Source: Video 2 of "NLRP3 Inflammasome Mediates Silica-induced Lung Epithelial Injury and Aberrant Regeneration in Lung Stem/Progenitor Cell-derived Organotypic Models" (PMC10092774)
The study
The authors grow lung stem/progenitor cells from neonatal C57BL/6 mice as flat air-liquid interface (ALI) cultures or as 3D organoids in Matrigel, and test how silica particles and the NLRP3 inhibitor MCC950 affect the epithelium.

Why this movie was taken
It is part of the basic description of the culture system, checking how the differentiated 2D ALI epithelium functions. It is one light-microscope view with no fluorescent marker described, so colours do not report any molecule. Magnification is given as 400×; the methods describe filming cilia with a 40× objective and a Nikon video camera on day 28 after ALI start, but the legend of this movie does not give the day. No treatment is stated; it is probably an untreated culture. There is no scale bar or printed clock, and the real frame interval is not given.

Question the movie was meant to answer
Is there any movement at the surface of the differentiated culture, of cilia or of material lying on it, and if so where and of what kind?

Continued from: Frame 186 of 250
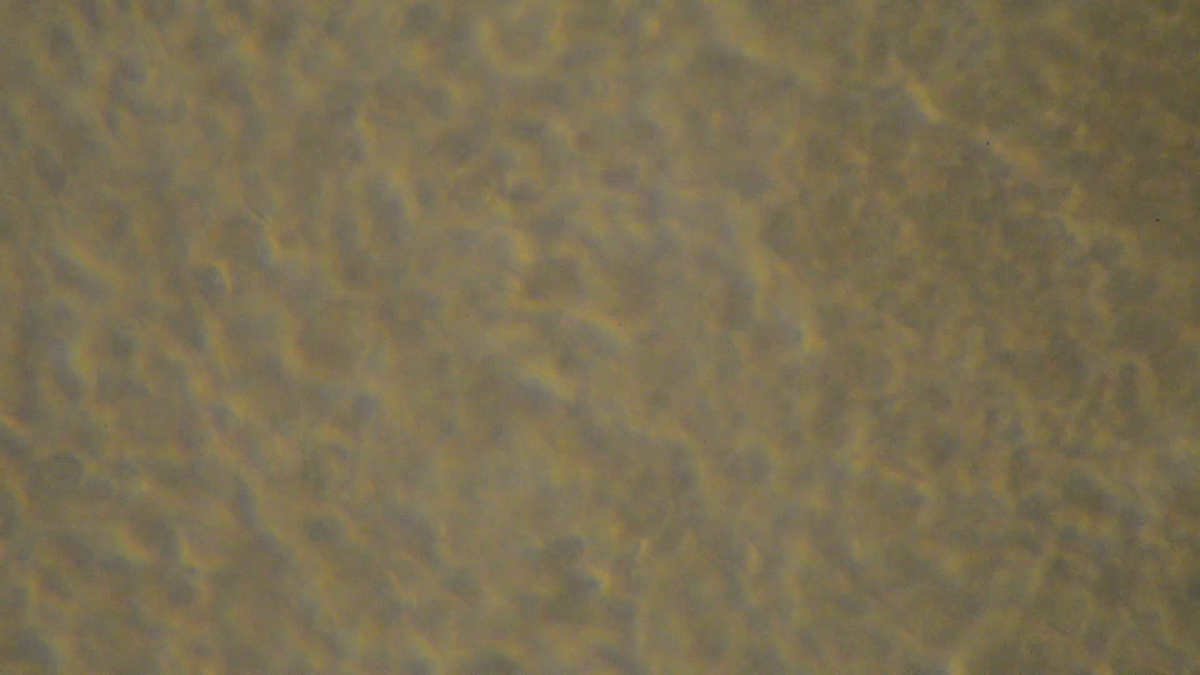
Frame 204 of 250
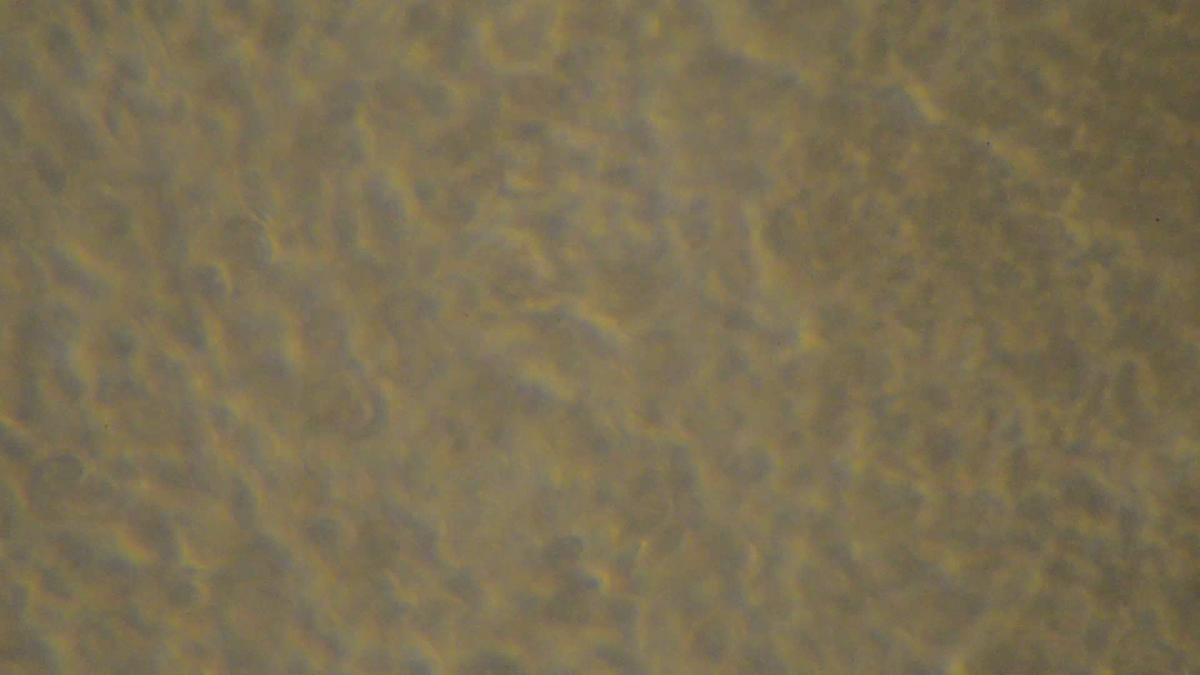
The apical current still feeds material down the left limb of the swirl while the inner body passes over the top of its own smaller circle. On the left, a body with a dark, crescent-shaped border becomes distinct late in the interval, below and slightly right of where the large follower had blurred. It is the same clump in a clearer view, having descended by most of its own width.

Near the middle, the dark inner body beside the hooked ridge shifts left by somewhat more than half its width and sharpens, and the hook opens into a smooth arch enclosing a rounded area. The arch is probably the ridge together with the refractile edge of this rounded body. The arc below, the lower ridge and the outlying cell borders stay in place, so the epithelium is not contracting. The short path near the centre and the longer path at the rim correspond to similar turns, as in a disc of mucus that rotates almost rigidly. Ciliary drive remains inferred because no beating is resolved.

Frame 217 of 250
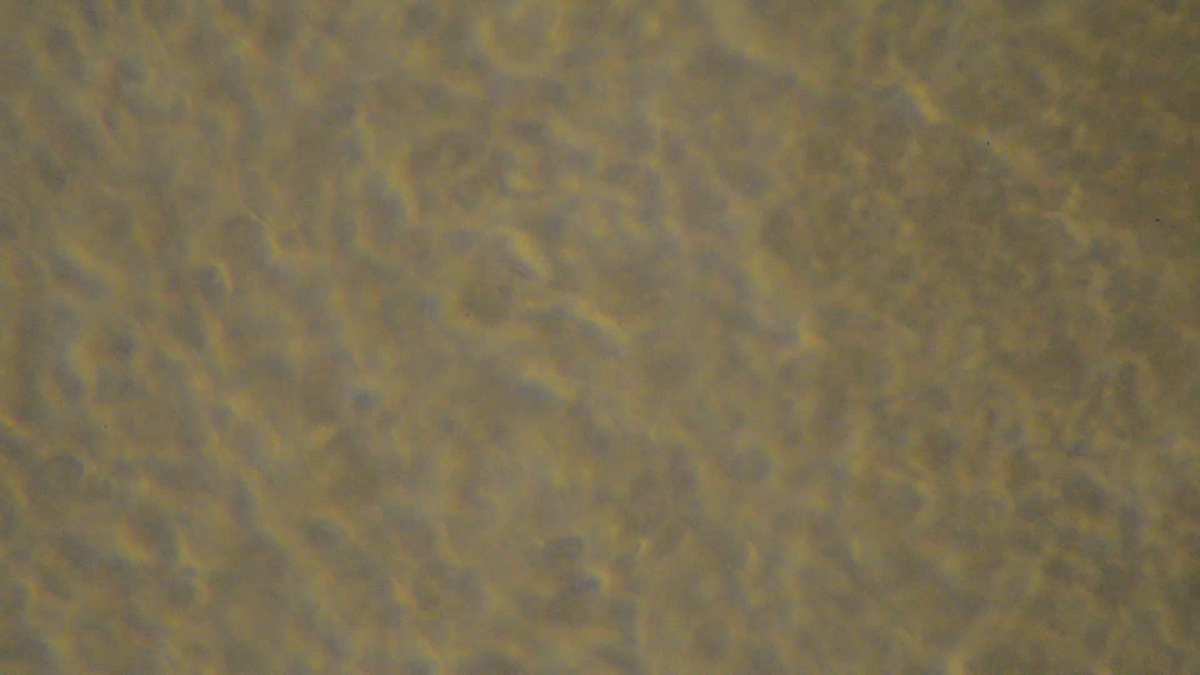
The apical current carries the inner body onto the descending side of its small circle, again showing that material near the middle is loose and mobile. This dark body, probably a shed cell or mucus clump, starts beneath the arch. It moves left and downward by somewhat less than its own width, sharpening late as it clears the ridge. The slanting ridge stays behind in nearly the same place, so it is probably fixed surface relief, or anchored mucus, whose outline changed as the body passed.

On the left limb, the crescent briefly becomes the rim of a rounded disc, then breaks up into a more diffuse patch. The clump itself keeps descending in even steps by most of its own width, so only its outline changes, probably because it turns or leaves best focus.

Outlying cell borders stay fixed. Inner and outer bodies have each turned a little over 300° since the first frame. The inner body's shorter path follows from its smaller circle, not from weaker transport there. Cilia remain the probable driver, but no beating is resolved.

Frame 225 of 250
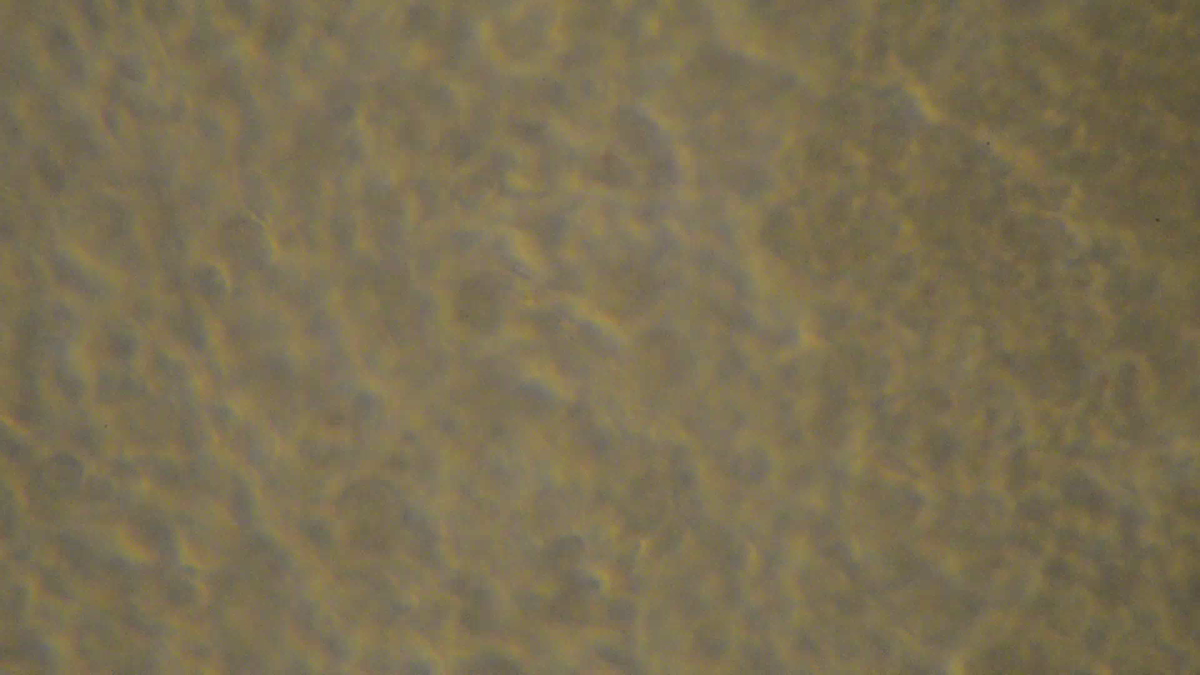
The apical current brings another body into the leftward limb of the swirl while the inner one turns at its own smaller radius. Above and right of the centre, a rounded body with a curved refractile edge, probably a shed cell or mucus clump that was rising on the right, moves up and left by about its own width. On the lower left, the large diffuse clump moves steadily downward and rightward by roughly half its width, starting to turn toward the lower limb.

The inner dark body moves left and slightly down by about a third of its width, keeping its rounded outline. This is a shorter distance than at the rim, but it is close to the same angle around the centre, so the body is not stalling or visibly tethered. In human bronchial cultures, ciliated surfaces can likewise turn mucus at constant angular velocity, like a rigid body (PMC5799192). The neighbouring ridges stay put, supporting fixed relief there. Cilia whose beats follow circular paths would fit, yet no beating is resolved.

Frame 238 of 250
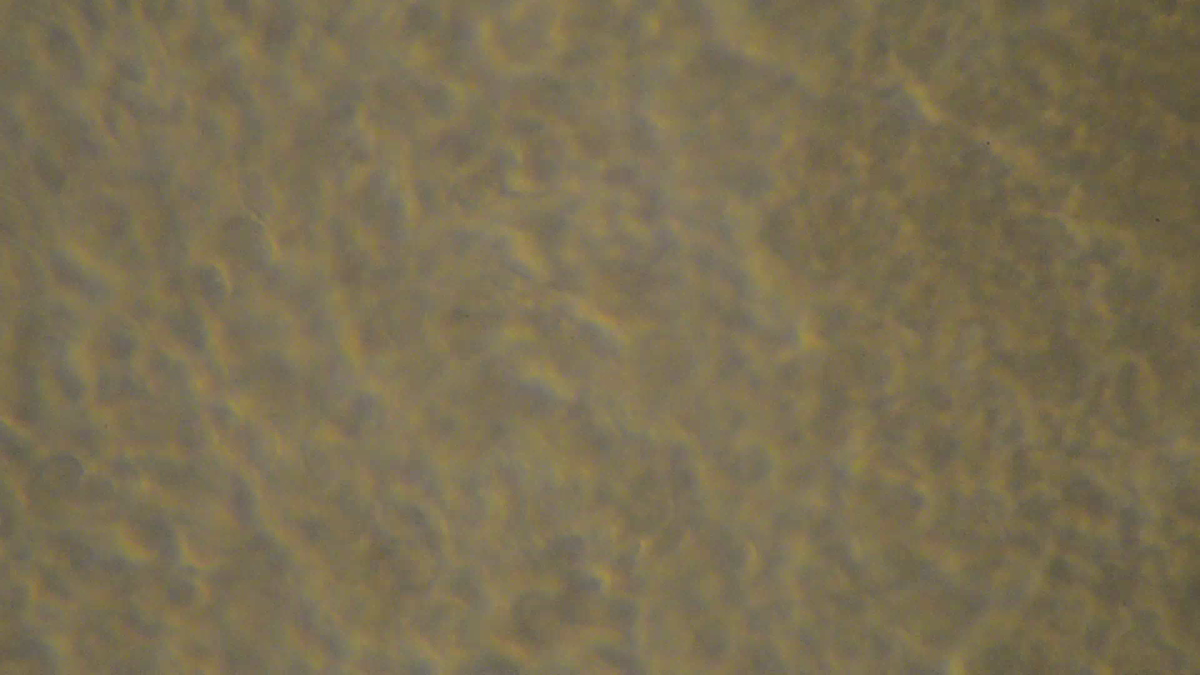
The apical current keeps material moving along the swirl's outer path, and the inner body goes on turning with it. On the lower left, the large diffuse clump, probably mucus or shed cells, moves down and right by most of its own width, then blurs as a curved edge forms above and to its right, probably part of its own rim. Below the centre, a smaller rounded body sharpens and moves rightward along the lower limb. Above the centre, the body in the leftward limb shifts left by more than its own width before fading.

The inner body moves downward and slightly left by about half its width while losing contrast, so it has entered the descending side of its small circle and probably changed depth as well. Its turn, about 14°, matches that of the clump far outside it, which argues against mucus tethering it in place. The neighbouring ridges remain fixed, supporting surface relief. Cilia remain the probable driver, but no beating is resolved.

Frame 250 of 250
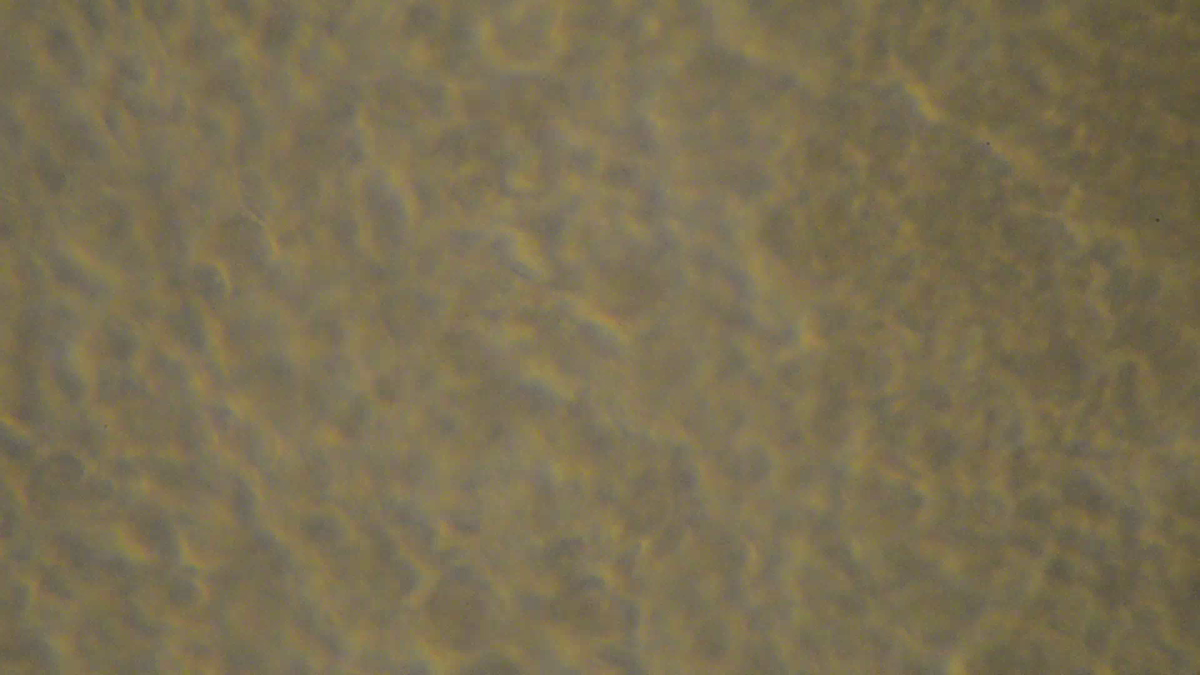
The apical current closes the loop at the end of the movie. Left of the centre, a rounded body, probably a shed cell or mucus clump, descends by more than its own width and reaches almost exactly the place where a similar small dark body lay in the first frame. Followed step by step, it is the same body after one counterclockwise turn. The large clump slides right and downward below the centre, back near its own starting angle after about 350° but somewhat farther out. The inner body, fainter but still traceable, has completed its smaller circle too. The central ridges and outlying borders stay fixed.

Across the movie, the demonstrated movement is therefore a disc of surface mucus and bodies rotating nearly as one piece over a stationary epithelium, about 1.4° per frame, with a sharp outer edge beyond which nothing visibly travels. Rotation at constant angular velocity is what ciliated human bronchial cultures produce when beat directions follow circles (PMC5799192), so functional multiciliated cells are the likely motor here. Their beating was never resolved in this view; filming faster, focused on the cilia, or stopping the cilia would test this.

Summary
In this epithelium, grown from lung progenitors, a stationary cell layer carries a rotating disc of mucus and loose bodies on its apical surface. In other ALI airway cultures, multiciliated cells drive such flow with dynein-powered cilia; here that motor is inferred. Cell borders and outlying ridges stay in place from frame 1 to 250, so the tissue neither contracts nor drifts. Bodies, probably shed cells or mucus clumps, move counterclockwise: down on the left, rightward below, up on the right and leftward above, with all four limbs clearly active together by frames 45–68. A large clump can be followed from below the centre (frame 1), up the right side (68), over the top (129), down the left (186–217) and back below (250). A small body at intermediate distance and an inner body make the same turn; all three cover about 350–365° in 250 frames. Angular speed is about 1.2–1.6° per frame at most distances from the centre, so bodies near the rim travel several times faster than those near the middle. The central ridges change outline as the inner body passes (frames 99–204) and then regain their starting form, so they are probably fixed relief. Real times are unknown because the frame interval is not given.

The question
Partly answered. Material on the differentiated surface clearly moves: loose rounded bodies circulate over fixed cells in a round region around the middle of the field, with no travelling material beyond its sharp edge. The motion is sustained, directed and regular, and several bodies complete or nearly complete one counterclockwise turn. Ciliary movement is not demonstrated: no cilia are resolved, and no cell shows a sustained, fixed, rhythmic flicker. In another recording from the same study, of beating cilia in 2D culture, many small fixed spots do flicker at a steady rhythm, so these cultures can have beating cilia and this view may simply be focused on the mucus or blurred by it. Cilia are the most likely driver, because near-rigid rotation matches what ciliated human bronchial cultures do (PMC5799192). Evaporative or thermal flow seems less likely but was not tested.

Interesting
First, the mucus turns almost as one piece instead of swirling faster or slower at different radii. In human bronchial cultures, such rotation at constant angular velocity arises where cilia beat along circular paths and push harder farther from the centre (PMC5799192). A cohesive mucus gel could also lock the bodies together. I am confident of the rotation, less of its cause. Tracer beads before and after a mucus wash, with maps of cilia beat direction, would separate these.

Second, the disc ends abruptly, although the cell layer continues beyond it. The edge might mark the limit of a patch of ciliated cells, or only of the mucus. In human cultures, swirl size grows with ciliated-cell density (PMC5799192). The edge is clear, its cause a guess; staining cilia and mucins in the filmed field, and reversible cilia arrest, would test it.

Third, several roughly cell-sized bodies circulate, which might mean the layer is shedding cells. Their motion is clear, their identity uncertain; mucus clumps would also fit. Collecting apical washes for nuclear, epithelial, viability and mucin stains would identify them, and repeated washes would show whether shedding continues.

